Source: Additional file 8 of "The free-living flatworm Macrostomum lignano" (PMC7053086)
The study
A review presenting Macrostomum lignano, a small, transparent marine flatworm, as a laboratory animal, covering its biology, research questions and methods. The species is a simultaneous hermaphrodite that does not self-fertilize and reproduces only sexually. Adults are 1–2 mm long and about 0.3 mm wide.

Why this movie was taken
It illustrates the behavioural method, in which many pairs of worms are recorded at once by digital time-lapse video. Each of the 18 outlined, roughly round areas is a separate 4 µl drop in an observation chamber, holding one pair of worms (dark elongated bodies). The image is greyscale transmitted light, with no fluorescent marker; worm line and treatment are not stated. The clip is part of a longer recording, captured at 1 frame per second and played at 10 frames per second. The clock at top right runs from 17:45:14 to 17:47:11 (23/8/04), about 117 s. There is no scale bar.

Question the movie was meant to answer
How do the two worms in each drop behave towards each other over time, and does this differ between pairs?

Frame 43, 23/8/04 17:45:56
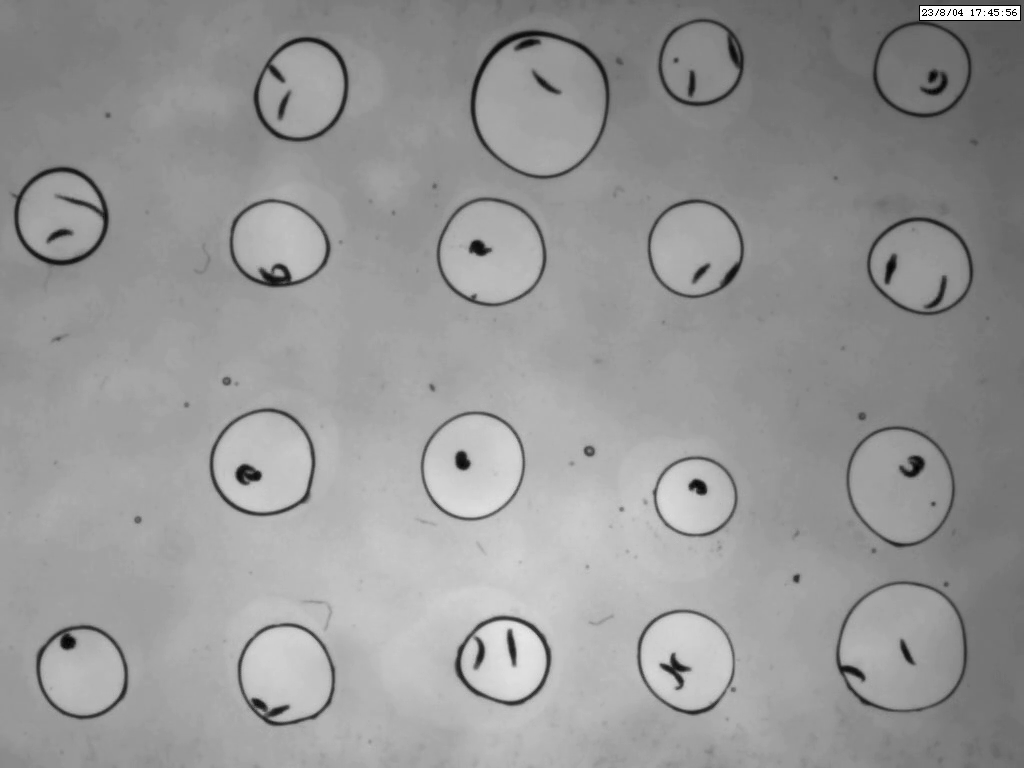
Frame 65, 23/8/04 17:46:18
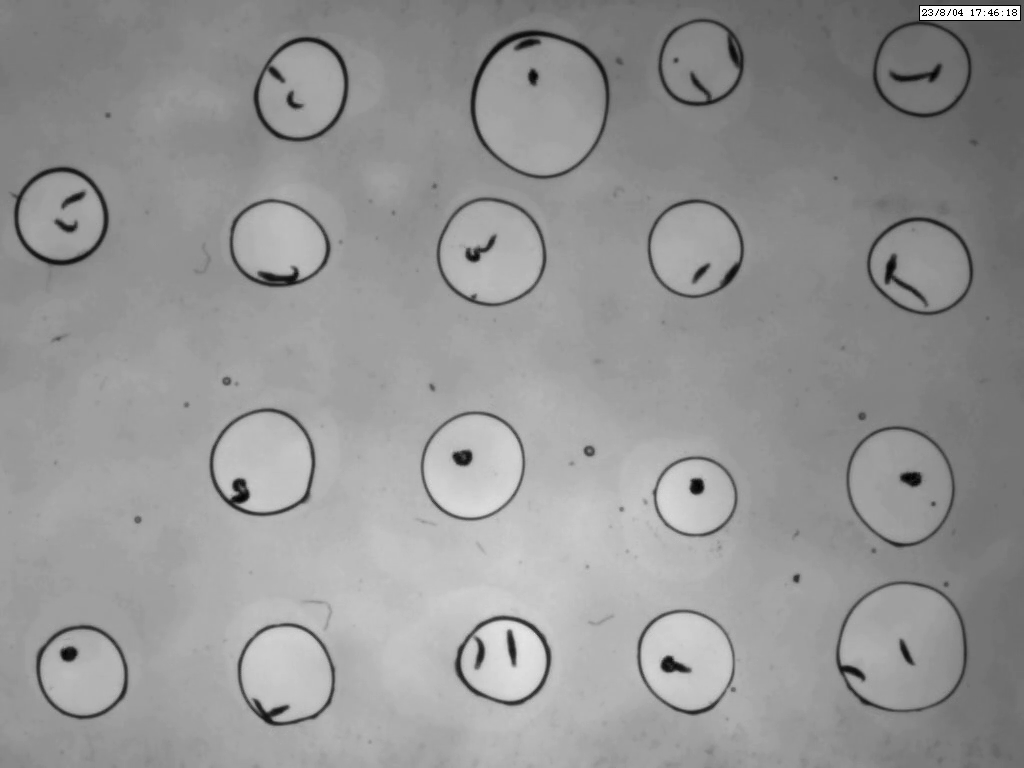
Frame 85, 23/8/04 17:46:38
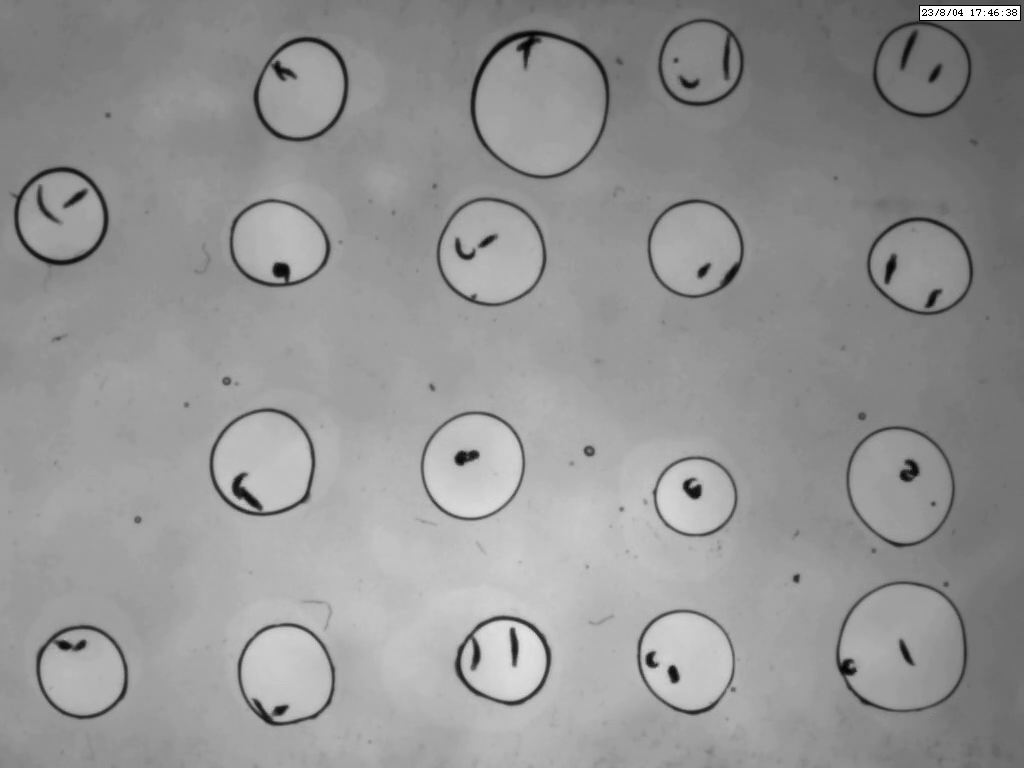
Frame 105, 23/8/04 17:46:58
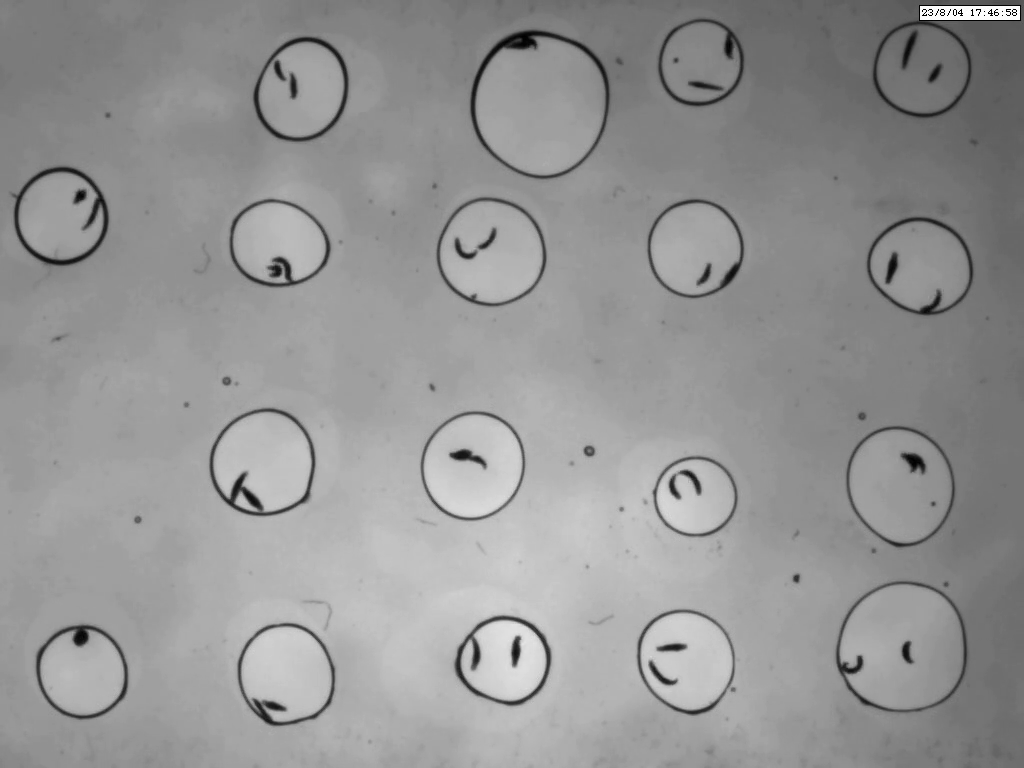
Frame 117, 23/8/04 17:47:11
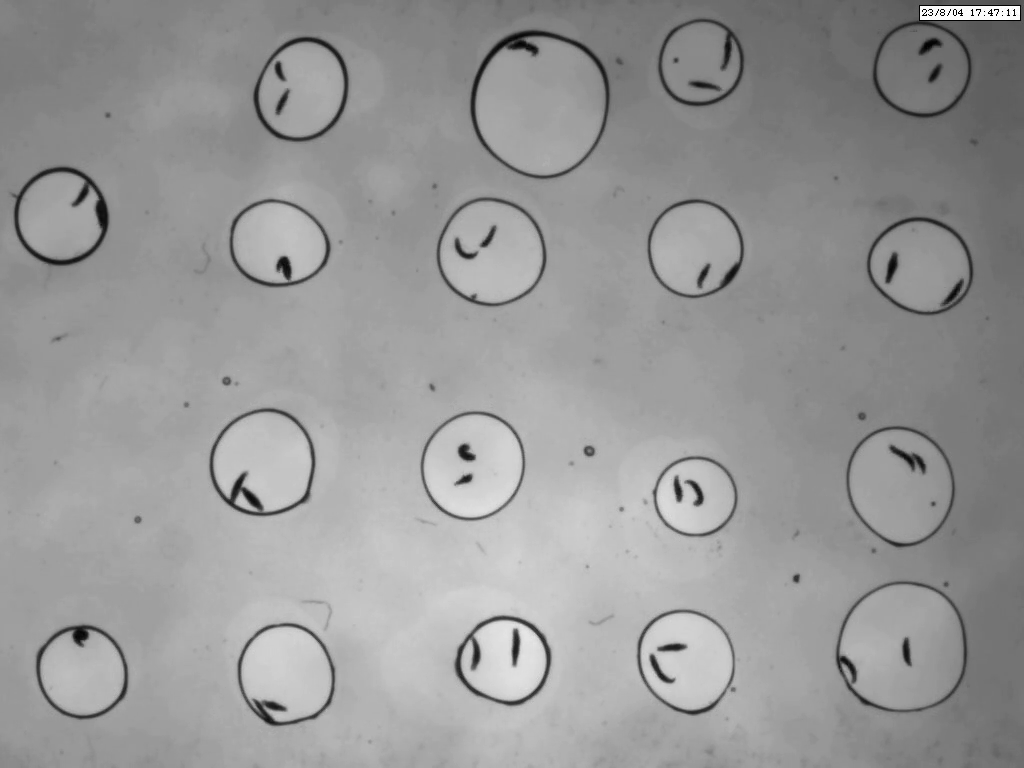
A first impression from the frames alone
One pair forms three still discs in about 80 s without clearly parting. Frames: compact, nearly still discs recur about 17:45:51-17:46:03, 17:46:18-17:46:27 and from 17:46:58 to the end, close to the same place, with looser but touching postures between them. Established: the rate cited in the notes is about six copulations per hour, so three full matings in this time would be far above average. Inference: these may be failed insertions followed by retries, one mating interrupted by loosening, or a true burst of remating. The 5 s posture rule cannot separate these.

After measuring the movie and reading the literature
Worm pair clasps three times, still only once
In one drop, two mating flatworms curl into a tight ball three times in 80 seconds, but only the third ball sits still like those of four neighbouring pairs, so this is more likely restless courtship or unsettled clasps before one mating than three matings, although sperm transfer cannot be seen.

When two Macrostomum lignano mate they curl around each other into a tight disc, tail plates belly to belly. The first reader saw one pair make three still discs in about 80 s and asked whether this was repeated mating, failed tries or one interrupted mating. The deciding test, seeing the stylet or sperm, cannot be run at this magnification; what follows concerns posture and movement only.

Three discs are there, at frames 38-50, 65-74 and about 105-117. Only one of the three is still. The first two shift by a median 2.9 and 2.6 pixels every second, about a sixth of their width, without going anywhere; the third shifts by 0.6. Still discs in four other drops shift by 0.2-0.9. Outline matching suggests that discs 1 and 2 also turn, but at one frame per second this is aliased.

Across all 18 drops, 8 pairs form a compact clasp of at least 4 s. Five of these 8 have exactly one still spell of at least 7 s, and in 3 of those 5, this pair included, a long moving clasp comes first. A restless clasp followed by one still disc is therefore shared by three pairs, not peculiar to this one. What is peculiar, in this clip, is that the moving clasp twice looked like a finished disc.

The pair did not simply stay locked. After disc 1 it stayed tangled and turning; after disc 2 the bodies unrolled until only the tail ends touched (frames 78-89), then re-engaged crosswise and side by side before disc 3.

Two measurements go against my reading. Disc 1 keeps its outline as rigidly as a still disc, and this pair's moving clasp is more rigid than every other moving clasp (0.08 against 0.10-0.21). Disc 2 also ends in the tail-linked unwinding seen after still discs and in Additional file 2, although drop 5 unwinds joined after a clasp that hardly settled. I therefore hold restless courtship or unsettled clasps before one probable mating at 65%, and leave 22% for a real but unanchored mating followed by quick remating.

The source paper says only that pre-, peri- and postcopulatory interactions can be seen. The nearest paper opened, PMC7393371, scores posture held for 5 s with tail-plate contact. Discs 1 and 2 might pass on shape, so compactness alone could overcount, but I have no ground truth. Moving precopulatory clasps are probably in the 2004 description, which I could not open. Interest is low.

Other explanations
(1) Disc 1 or 2 is a real mating by a pair not anchored to the glass, rocked about while locked, followed by quick remating: about 22%. For: unusually rigid outline, tail-linked unwinding, and 10-13 s of the posture, which passes the published 5 s rule on shape. Against: motion; longest calm stretches are one step in disc 1 (f40-41) and two in disc 2 (f65-67, f72-74).
(2) One mating interrupted and resumed: about 8%. For: contact is held from disc 1 to disc 2. Against: unrolling at f78-89 and fresh approach at f90-98 before disc 3.
(3) Three full matings: about 4%. For: posture, 10-13 s each. Against: motion in 2 of 3. Random timing at 6 or 15 matings per hour gives p 0.0004 or 0.005 for three in 80 s in a given pair; the pair was picked from 18 and courtship is clustered, so this is a weak argument.
(4) Imaging artefact: about 1%; no drift or duplicates.
Failed insertion attempts and plain courtship turning cannot be separated within the main explanation.

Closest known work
Nearest: PMC7393371 (opened). Same species, same drop chambers and 1 frame per second. About 6 copulations per hour; copulation scored as tight interlinking with tail plates in ventral contact for at least 5 s, ending when tail plates separate; copulation interval varies widely among pairs (CV 100%). Passages read give no unsettled clasps, bursts or stillness measure. By its end point the tail-linked f78-89 would belong to a copulation, if disc 2 was one.
PMC11948766 (opened): scores interlinked posture across Macrostomum; in M. hamatum the stylet pokes for seconds before ejaculate moves, so posture alone does not show transfer.
PMC6953679 (opened): 6-15 copulations per hour. PMC4107727 (opened): distinct pre- and postcopulatory behaviours. PMC7857279, PMC8822660 (opened): nothing specific.
Not opened: Schärer, Joss & Sandner 2004, the original description; from memory it names circling and reeling before copulation, so moving clasps are probably already described.
Left as new: only the motion measurement separating still from moving discs, in one short clip.

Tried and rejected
First shape-run detector missed visible discs in drops 9, 10 and 6; replaced by a check, which finds them. That looser detector merges discs 1 and 2 into one clasp f38-77, so it does not itself separate the three discs; the separation rests on the stricter rule and frames. Fixed-threshold overlap includes rim and debris; replaced. Image-rotation fit is blind for round discs; polar fit remains aliased. Tail-linked unwinding as a marker of mating: weakened by drop 5. First crop missed the worms. Searches for reeling, failed attempts and remating bursts found nothing specific.

